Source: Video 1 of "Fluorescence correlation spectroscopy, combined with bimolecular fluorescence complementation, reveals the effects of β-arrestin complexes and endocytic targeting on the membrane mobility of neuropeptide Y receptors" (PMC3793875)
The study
The authors use fluorescence imaging and fluctuation methods in living human embryonic kidney cells (HEK293 type) to study how neuropeptide Y (NPY) receptors, G protein coupled receptors of the cell surface, behave when stimulated, and what part the adaptor proteins called β-arrestins play.

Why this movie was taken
It follows the normal (unmutated) Y1 receptor over time in live cells given its agonist NPY at 100 nM; a companion movie films a mutant receptor. The cells are 293TR cells, with receptor expression switched on by tetracycline beforehand. The only colour, green, is superfolder GFP fused to the end of the Y1 receptor, so it shows where the receptor is. Single panel, live confocal microscopy; the methods describe a 63x objective and 37 °C for such imaging. The caption gives 10 min with NPY. The frame interval, the exact frame at which NPY was added and the scale are not stated, and no clock or scale bar is visible in the first and last frames.

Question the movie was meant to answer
Does the distribution of the Y1 receptor in the cells change during NPY treatment, and if so, how and when?

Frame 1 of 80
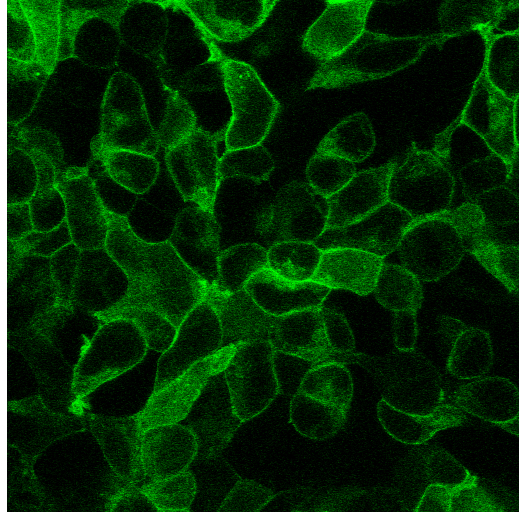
These HEK293-derived cells are making the Y1 receptor, a seven-helix protein that sits in the plasma membrane with its peptide-binding face outward. From other work, NPY binding makes Y1 activate Gi/o proteins, which lowers cAMP. Kinases then phosphorylate the receptor's cytoplasmic tail, β-arrestin docks there and uncouples the G protein, and the receptor can be gathered into clathrin-coated pits and carried into endosomes, from which much of it can recycle. The experiment asks whether 100 nM NPY drives that relocation and how fast. Only the receptor is tagged, so arrestin binding and signalling must be inferred.

At this point Y1 looks like a resting surface population: superfolder GFP traces thin, mostly continuous outlines around the cells, while many interiors, probably including nuclei, are dark. Signal is stronger where neighbours touch, as two membranes lie together, and at ruffled edges where membrane is folded. Some cells show a hazy interior, either receptor still in the secretory pathway or membrane the optical section grazes face-on. A few carry isolated bright spots or a compact internal patch, but there is no widespread endosome-like punctation. Brightness differs between cells, so induced expression is uneven. If NPY is already present, it has not yet visibly redistributed the receptor.

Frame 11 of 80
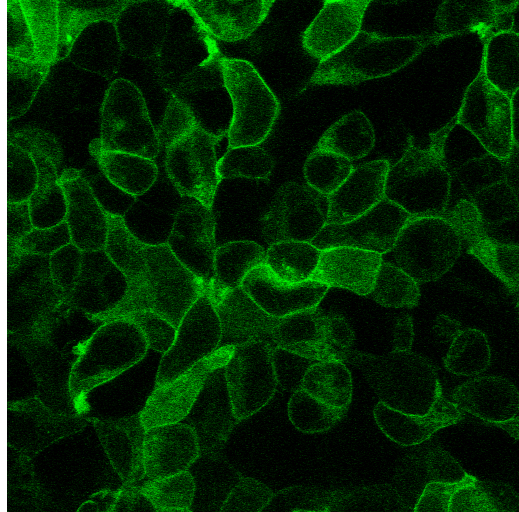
Y1 remains mainly a surface receptor over this interval: the superfolder GFP outlines stay thin and largely continuous, contacts between neighbours keep their stronger signal, and no general rise in internal spots appears. The few spots inside individual cells come and go, as expected if single vesicles cross the optical section, so they do not show a wave of endocytosis. The compact patch inside one of the paired cells persists, which fits a standing pool, probably Golgi or recycling compartment, rather than newly internalised receptor.

The cells themselves are active. Receptor-rich ruffles and fine projections at free edges keep remodelling, and the tufts on one elongated cell become more compact, probably through actin-driven folding and retraction of membrane. Several faces blur or sharpen, probably with a slight focus shift.

Either NPY has not yet been added, or binding and G protein signalling, invisible with this tag, have not yet led to detectable internalisation.

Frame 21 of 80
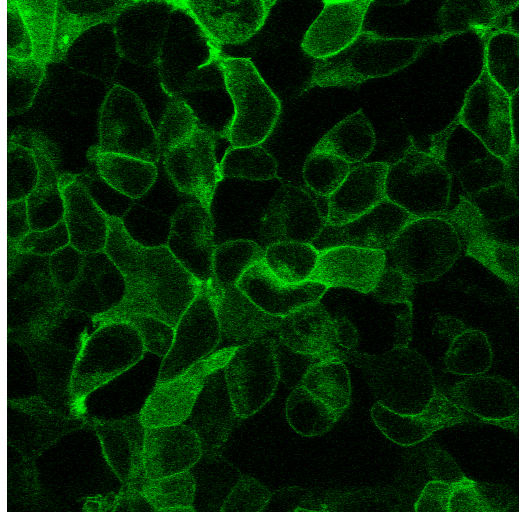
Y1 is still held at the plasma membrane: superfolder GFP continues to trace smooth, mostly unbroken outlines, shared contacts stay strong, and cell interiors gain no lasting population of spots. The spots in the small central cell fade instead of multiplying, while the compact patches inside the paired cells flicker in sharpness but persist at nearly the same brightness. That fits standing compartments, probably Golgi or recycling membrane, seen through a slightly moving optical section, not a growing endosomal load.

The visible activity is at the cell cortex. On the elongated cell, the side ruffle opens into a loop and then flattens along the edge, while the tuft at its tip swells around frame 15 and then shrinks back. Elsewhere a contact briefly crumples, and a thin process becomes clearer at the top of one cell. Actin remodelling probably drives these changes, with Y1 simply marking the folded membrane; nothing ties them to NPY. Some clearer outlines probably reflect cell movement or focus drift.

Detectable internalisation has therefore not begun, though early arrestin recruitment or submicroscopic receptor clustering could be under way unseen.

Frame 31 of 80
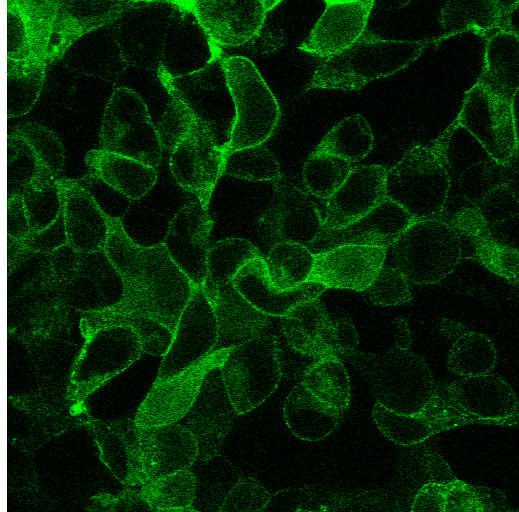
Y1 has begun to leave its even spread in the plasma membrane and gather into small clusters, the first change that looks like a response to NPY. Outlines stay mostly smooth through about frame 28. Faint grains appear around frames 29-30, and between frames 30 and 31 the number of distinct spots across the field nearly doubles, to more than twice its earlier steady level. By frame 31 many cells have beaded edges, with fine dots also on membrane seen face-on. Several outlines look dimmer between the beads, as if receptor were drawn from the surrounding membrane.

Near-synchronous onset in separate cells favours a shared stimulus over random vesicle traffic; a focus shift alone would not readily turn smooth edges into dots. Probably phosphorylated Y1 is binding β-arrestin and collecting in clathrin-coated pits, though neither protein is labelled. Most dots still lie at or near the surface, so clustering is clearer than internalisation. The brightest cells keep smoother rims, perhaps because abundant unclustered receptor masks the clusters.

Separately, one cell draws out a pointed, receptor-rich process toward its neighbours, probably actin-driven.

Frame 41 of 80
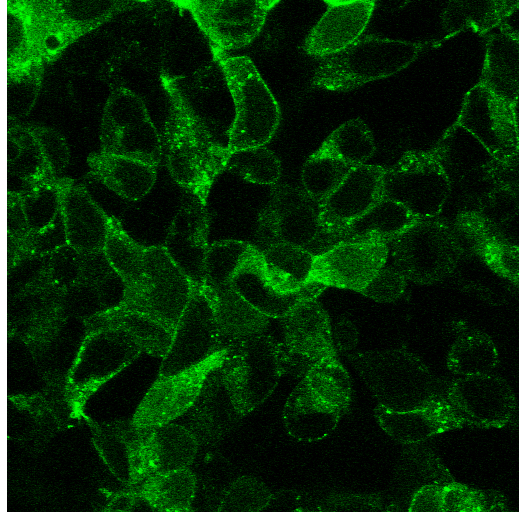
Y1 is now moving from surface clusters into the cells, so clustering has become endocytosis. From frame 31 the fine grains become both more numerous and brighter, until about frame 38, when the number of distinct spots levels off at roughly six times its resting level. By frames 38-41 many cells hold bright spots set in from the edge, crowded in the cytoplasm beside dark, probably nuclear, regions and at cell corners. Small vesicles are probably delivering receptor to early endosomes, which concentrate it, though no endosome marker confirms this.

The surface pool is shrinking but not gone: several outlines turn thinner and broken, and the bright contact between the paired cells loses about a quarter of its strength. Some of this could be focus drift, but drift would not build spots progressively in so many cells.

Timing differs between cells. The tall, strongly expressing cell keeps a mostly smooth rim until about frame 38, then shows spots just inside it; the spindle-shaped bright cell gains a few dots from about frame 34 and is clearly speckled from 38. This fits abundant receptor masking or saturating the uptake machinery, probably arrestin and clathrin. The blocky bright cell near the centre remains mostly hazy.

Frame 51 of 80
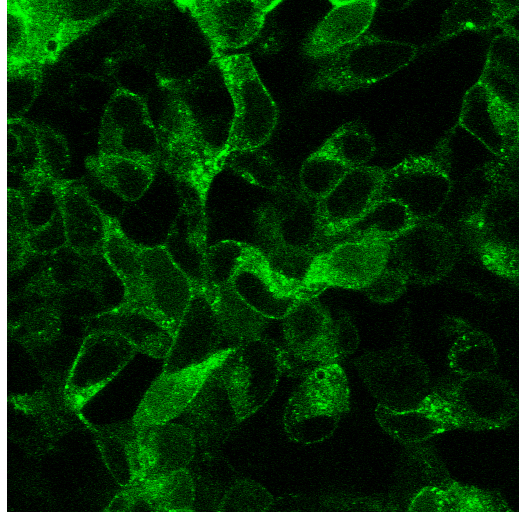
Y1 is now collecting deeper in the cells, as the response shifts from forming surface clusters to sorting what has been taken up. The small cell beneath the tall one loses most of the beads along its rim while a few strong spots remain on one side. Its neighbours gather spots in the wedge of cytoplasm beside dark, probably nuclear, regions. In the lower pair, receptor fills the cytoplasm between the cells by frames 46-48 and a compact patch brightens beside the dark region, while the boundary between the two cells can no longer be traced. Vesicles are probably being carried inward along microtubules, and early endosomes may be fusing, though neither is labelled and some spots merely leave the optical section.

The tall, strongly expressing cell now joins in fully: its rim thins while its cytoplasm becomes brighter and granular, so its uptake was delayed rather than absent. The spindle-shaped bright cell also responds, its tapered end turning granular.

Surface receptor persists along many outlines and contacts, so internalisation is incomplete; recycling could help maintain this pool. The number of bright spots falls by roughly a sixth from about frame 42 to 49 and then holds. Merging, dispersal or slow focus drift could each do this; the spots do not grow visibly larger, so this alone does not show fusion or emptying.

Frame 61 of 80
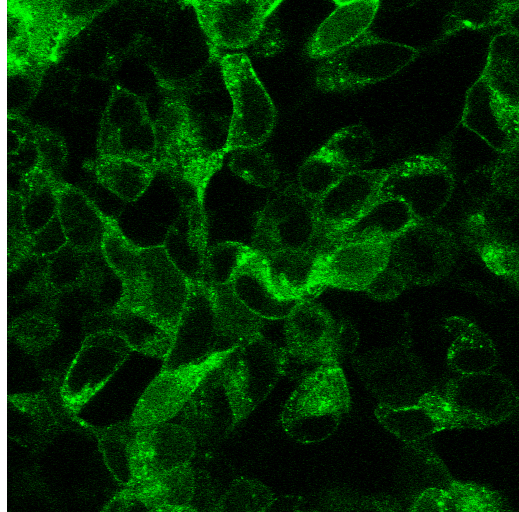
Y1 trafficking appears to have reached a near-steady state, with receptor held in cytoplasmic compartments while a surface pool remains. No fresh wave of clustering appears, and the number of distinct spots across the field stays level. The spot-filled cap beside the dark, probably nuclear, region of one cell persists throughout, as do the strong spots in the small cell beneath the tall one. In the rounded, vacuole-bearing cell of the lower pair, a compact bright patch beside the dark region is already present and persists, brightening slightly until about frame 58. A stable position for receptor-bearing vesicles, such as a perinuclear sorting or recycling compartment, would explain this, though no marker identifies it.

Many outlines, including those of the tall, strongly expressing cell and the bright oval cell near it, look continuous at frame 61. Continued uptake balanced by recycling could maintain this pool, as could receptor that never internalised. Sharper rims in several cells at once probably partly reflect focus, so they do not demonstrate recovery of surface Y1.

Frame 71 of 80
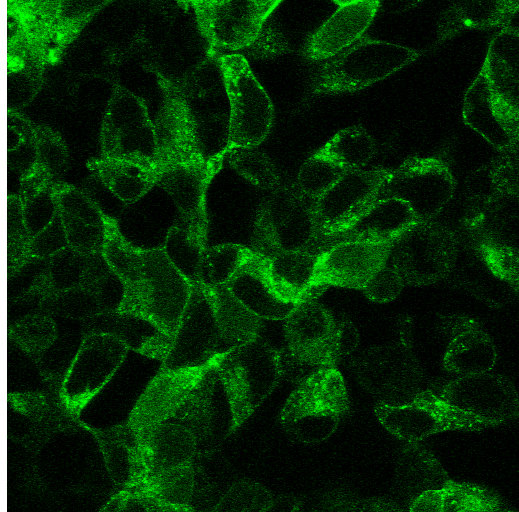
Y1 stays divided between endosome-like compartments and a surface pool, and the response holds its level rather than starting a new phase. Distinct spots stand out in the cytoplasm of many cells through frames 63-69, but neither their number nor their apparent width rises, so the movie does not resolve endosome growth or fusion. The tall, strongly expressing cell holds coarse spots in its upper cytoplasm inside a continuous rim, so even this late responder carries internalised receptor. Endosomes are probably sorting Y1, with recycling perhaps feeding the membrane, but a steady outline cannot separate recycling from receptor that never left.

In the rounded, vacuole-bearing cell, the compact patch beside the dark region keeps its brightness while spots around it become more or less distinct. This fits a lasting collection of vesicles near the nucleus with individual members moving through the optical section.

Below the tall cell, a broad wedge of cytoplasm narrows into a slender, spot-bearing strand, probably by cytoskeletal retraction, showing that the cells keep remodelling while the vesicles travel with them.

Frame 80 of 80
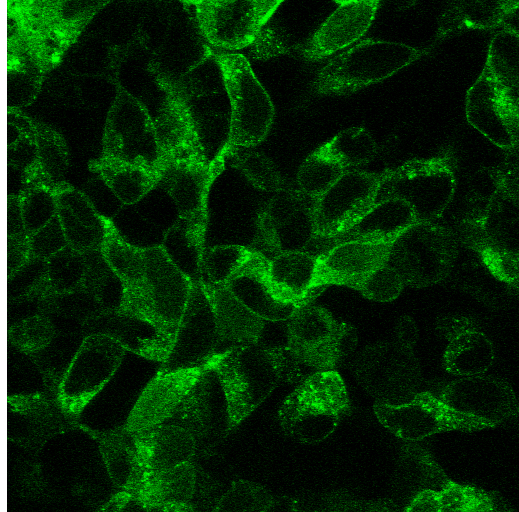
Y1 ends the movie divided between endosome-like compartments and the plasma membrane, and this interval brings no new phase: the number of distinct spots stays level. The cap of cytoplasm beside one dark, probably nuclear, region stays packed with receptor, although its spots spread along the border through frames 73-77. Vesicles are probably moving, meeting and leaving the optical section while the population stays similar. The broad cell left of the tall, strongly expressing cell remains coarsely granular, as it has been since uptake began. The spindle-shaped bright cell keeps its receptor-rich, granular tapered end, with a more even signal over the rest of the cell.

Many outlines persist, so redistribution is partial; balanced uptake and recycling would explain this, as would surface receptor that never internalised.

Overall, Y1 stays smooth at the surface, clusters around frames 29-31, and internalises over the next seven to ten frames; after a modest fall in spot number it holds a plateau. This order fits arrestin- and clathrin-dependent endocytosis, but the receptor tag alone cannot show that either is required.

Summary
Y1 is a Gi/o-coupled receptor. In other work, its agonist-activated form is phosphorylated, binds β-arrestin and can enter cells through clathrin-coated pits. Here Y1 began as a surface receptor: superfolder GFP drew smooth outlines and contacts through about frame 28, while ruffles remodelled, probably by actin. Around frames 29-31, many cells gathered Y1 into fine clusters at or near the membrane. Spots then grew in number and brightness until about frame 38, roughly six times the resting number, and by frames 38-41 many lay inside the cells while many outlines thinned or broke, so clustering led into endocytosis. By frames 46-51 spots crowded the cytoplasm beside dark, probably nuclear, regions, consistent with inward transport. Spot number fell by about a sixth from frame 42 to 49, then stayed level to frame 80, with no visible growth in spot size. The cells held Y1 in both endosome-like compartments and the plasma membrane, a plateau that could reflect balanced uptake and recycling or receptor that never internalised. If the 80 frames span roughly the stated 10 minutes, clusters appeared near 3.5-4 minutes of the movie, but the interval and the time of NPY addition are unknown.

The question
Yes, Y1 changes its distribution: it clusters at the surface, then partly internalises. Frames 1-28 show the smooth surface pool, frames 29-31 the first clusters, frames 33-41 internalisation, and frames 49-80 persistent internal receptor alongside remaining surface receptor. The movie answers whether and in what order clearly, because the spots build progressively in many cells, which focus drift would not explain. The companion movie strengthens this: the mutant receptor, also given 100 nM NPY, keeps smooth outlines and gains no comparable spots over its 80 frames, so imaging or treatment alone does not produce them and the response depends on the receptor's own sequence. The movie answers when only by frame number, since the delay after NPY cannot be measured. It answers how only partly: the sequence fits arrestin- and clathrin-dependent endocytosis, but neither protein is labelled, and there is no untreated, antagonist or arrestin-deficient control in these two movies.

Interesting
Strongly expressing cells may respond later. Spots became clear in both the tall bright cell and the spindle-shaped bright cell only around frame 38, several frames after dimmer neighbours, and the blocky bright cell near the centre stayed mostly hazy. Abundant Y1 could saturate arrestin or clathrin, or simply mask clusters. Confidence is low to moderate; vary the tetracycline dose and measure the surface fraction by antibody labelling, with and without extra arrestin.

Internal Y1 gathers on one side of the cell, as in the cap beside one dark, probably nuclear, region from frames 41 to 80 and the compact patch in the lower pair from about frame 43. Endosomes may collect near the microtubule-organising centre, or the cytoplasm may simply be thicker there. Confidence is moderate for the asymmetry, low for the cause; image in three dimensions with Rab5, Rab11 and centrosome markers, then add nocodazole.

The shared boundary of the lower pair, clear at frame 31, can no longer be traced by frame 46, while spots fill the cytoplasm around it. Receptor at cell contacts may be internalised as readily as receptor at free edges, or one cell may have slid over the other. Because the boundary is lost, the spots cannot be assigned to one partner. Confidence is low; use whole-cell stacks with a second membrane marker and labelled NPY.

